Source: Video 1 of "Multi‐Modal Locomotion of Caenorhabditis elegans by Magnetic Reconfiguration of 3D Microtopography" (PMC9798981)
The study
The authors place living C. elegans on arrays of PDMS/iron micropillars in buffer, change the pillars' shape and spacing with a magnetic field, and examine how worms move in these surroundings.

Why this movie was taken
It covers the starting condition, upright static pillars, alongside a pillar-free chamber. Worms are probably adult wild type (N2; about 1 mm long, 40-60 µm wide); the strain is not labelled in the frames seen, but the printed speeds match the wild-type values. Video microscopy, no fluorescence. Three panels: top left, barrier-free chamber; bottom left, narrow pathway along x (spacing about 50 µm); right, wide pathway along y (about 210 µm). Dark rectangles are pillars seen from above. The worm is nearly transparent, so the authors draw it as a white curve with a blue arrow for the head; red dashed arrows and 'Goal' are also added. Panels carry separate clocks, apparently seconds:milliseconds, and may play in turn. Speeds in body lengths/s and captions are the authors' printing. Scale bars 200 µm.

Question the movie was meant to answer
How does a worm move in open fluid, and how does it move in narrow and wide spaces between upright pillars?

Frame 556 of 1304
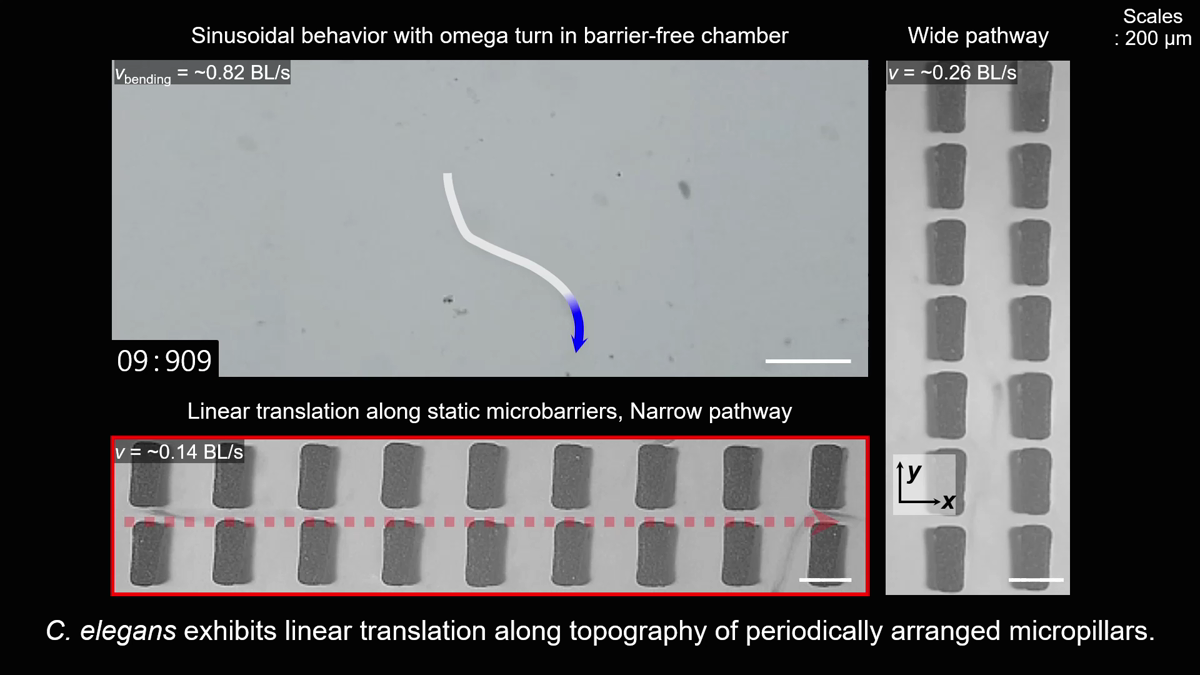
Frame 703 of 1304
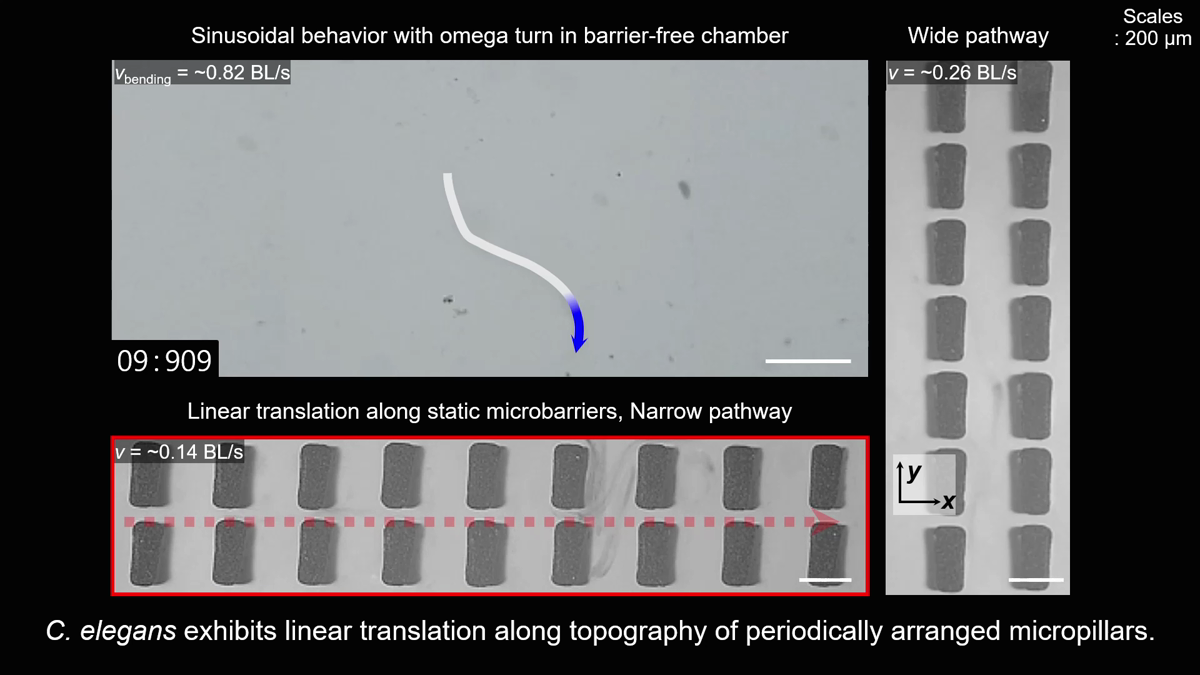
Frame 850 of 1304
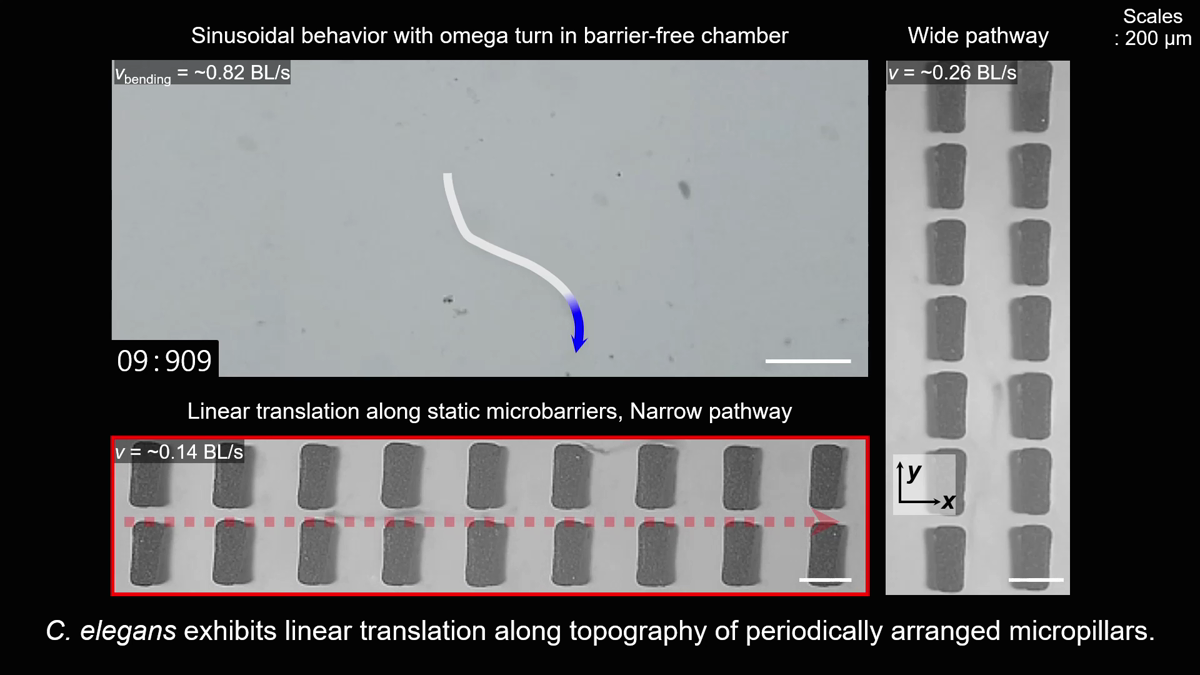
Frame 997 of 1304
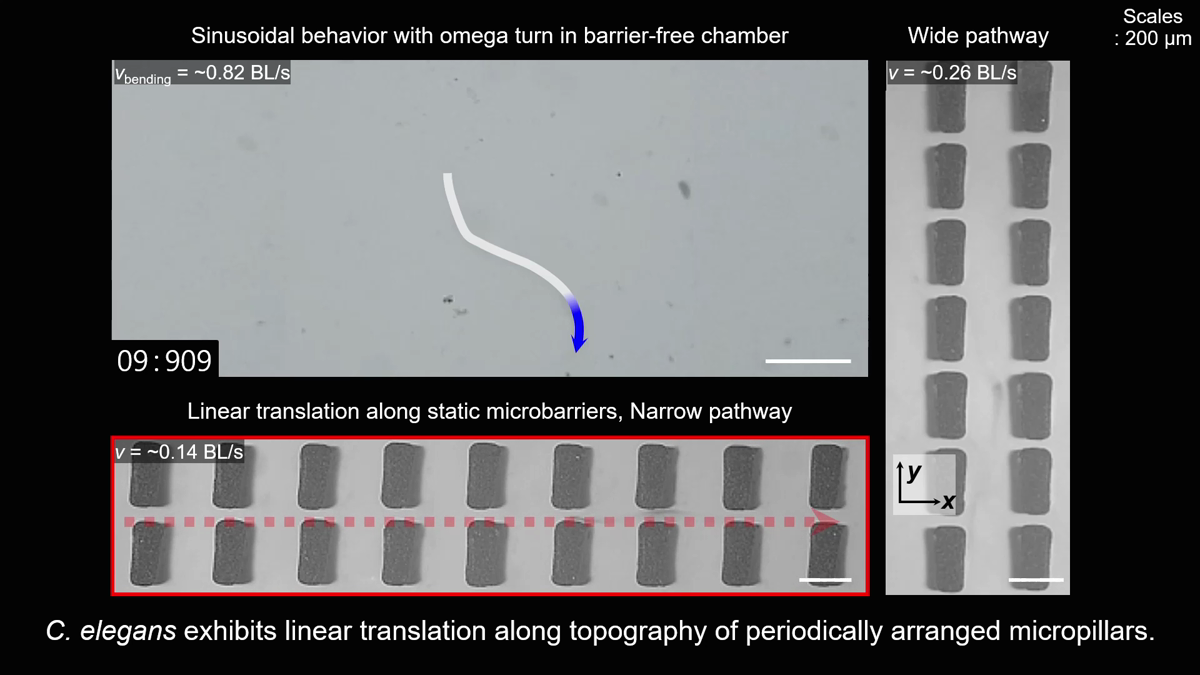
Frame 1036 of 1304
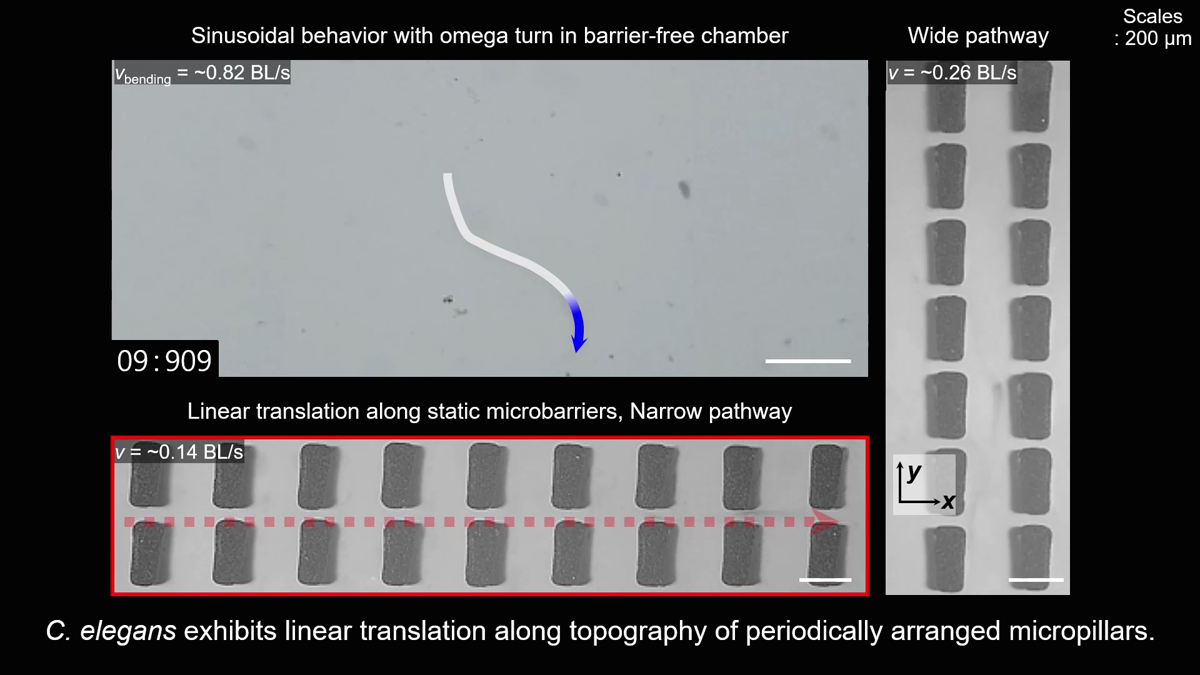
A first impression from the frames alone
The same forward wave gives two outcomes: stalling in place or running at about 0.2 mm/s. Seen: the worm stays in place while bending (about 556-628 and 745-835), and between and after these stalls it advances, finally about 1 mm in 5 s. The bending rate stays near 1.8 cycles/s and bends keep passing from head to tail, so neither a pause nor a reversal explains the stalls. Inference: the worm switches between a slipping and a gripping mechanical state without an obvious change of motor program, perhaps depending on the phase of the wave relative to the pillars. One average speed (printed 0.14 BL/s) hides these two states.

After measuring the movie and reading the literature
Worm keeps beating while its progress stalls
In one recorded run, a swimming roundworm in a channel about as wide as its body kept beating about 1.7-1.9 times a second while its progress went from none (2.4 seconds, once clearly) to about 0.2 mm/s; why is not known.

First the limits: this is one worm in one run, one of its two reported stalls is a full stall, and no test of the cause could be run. Bend amplitude outside the gaps, pillar contact and muscle drive are not measurable here.

The worm squeezes between pillars about 48 um apart. Its body darkens the image each time a bend passes through a gap, so each gap works as a fixed sensor. A background-subtracted kymograph shows a worm that stays put for 2.4 s (frames 556-628), with head and tail displaced by about 10 um. It then advances slowly, 80-102 um/s over two pitches, and from about frame 845 doubles its rate to 177-207 um/s over three (a check traces). In the second reported stall, 745-835, the tail parks but the faint head creeps forward: a near-stall.

Bends keep arriving every 16-18 frames, 1.7-1.9 per second, stalled or running; single spectral estimates in the run are scattered (1.28-1.96 Hz). Rear gaps lag front gaps in all seven epochs tested, so the wave never reverses. The dissociation between beating and progress is therefore seen.

The 'slipping versus gripping' reading goes too far. From the lag I infer a wave speed of about 1.4-2.7 mm/s, so the fast stretch is only about a tenth of wave speed: still slipping. Intermediate speeds exist, so two states are not shown.

Does the head finding the next gap end a stall? In the second stall the head swings into the aisle, and a firm signal in the next gap coincides with the run. But stall 1 does not fit, faint head signal enters the gap about 1.5 s before the tail moves, and the head also swings aside during the run. A neighbouring worm leaves at about the same time. The cause stays open.

In Video 5 (twisted pillars) the wild-type worm never drops below 167 um/s; trp-4 slows to 59 um/s; only mec-4 nearly stalls, in 3 of 13 windows, with pulses continuing in the kymograph. So there is no wild-type repeat.

The paper reports averages, 0.14 +/- 0.09 BL/s; Fig 1d-ii shows crowded early and spread later points without comment. I read only the caption of Fig S17. An earlier study already showed that worms swim with great slip and that posts set progress per beat (PMC2430527).

Verdict: a real but modest single-run case of a known effect, mechanism untested.

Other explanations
1. Small change in bend amplitude, shape or motor drive below resolution (25%): for, in-gap amplitude is clipped at about 48 um, aisle segments are faint, sampling is 10 Hz; against, no rise in rate and no change of wave direction. Not excluded.
2. Wedging of a thick body region as the separate cause (10%): for, body width 40-60 um against about 50 um gaps, and Fig S17's caption reports a fat trp-4 worm trapped; against, the same worm later passes identical gaps fast.
3. Neighbouring worm (7%): for, another worm sits in gap 6 at about 690-775 and hangs nearby until about 844, when the fast run starts; against, in stall 1 other worms are about 0.9 mm away.
4. Visibility or editing artefact (3% for stall 1; larger for the limits of stall 2): tips are conspicuous mainly in gaps; against, fixed-gap crossing times still halve after about 845.
5. Two discrete grip/slip states as first proposed: not supported. Stretches at 80-100 um/s exist and the fast stretch still slips heavily.

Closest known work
PMC2430527 (opened): C. elegans in fluid-filled post arrays. Same: swimming slips heavily, moving a fraction of a wavelength per cycle; 0.12 mm/s at 1.5 Hz in bulk, over 1.3 mm/s at 1.92 Hz among suitably spaced posts; mec-4 worms are slower there. Progress per beat set by obstacles is thus known. Left as new: only that progress per beat varies, down to zero, within one worm in one regular lane (1 run).
PMC9798981 (source, opened): averages and an undiscussed track plot.
PMC12831010 (not opened, abstract): centipedes in lattices; obstacles as drag or thrust.
Majmudar and colleagues 2012 on worms among pillars: recalled only, not returned by the search; a lead, not a test.

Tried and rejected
Repeated or spliced frames, reversal and pause in beating: rejected. Tip tracking alone: head and tail envelopes step because the worm is faint between pillars, so fixed-gap times were used. 'Gripping' run: rejected by the slip estimate, which is inferred from phase lag. Speed against lattice phase: undecidable with seven or eight pitches and gap-biased visibility. Wide lane: no stall seen by eye in a 3.7 s kymograph; not tracked. In my first version I counted trp-4 as near-stalled; its lowest window, 59 um/s, does not justify that.

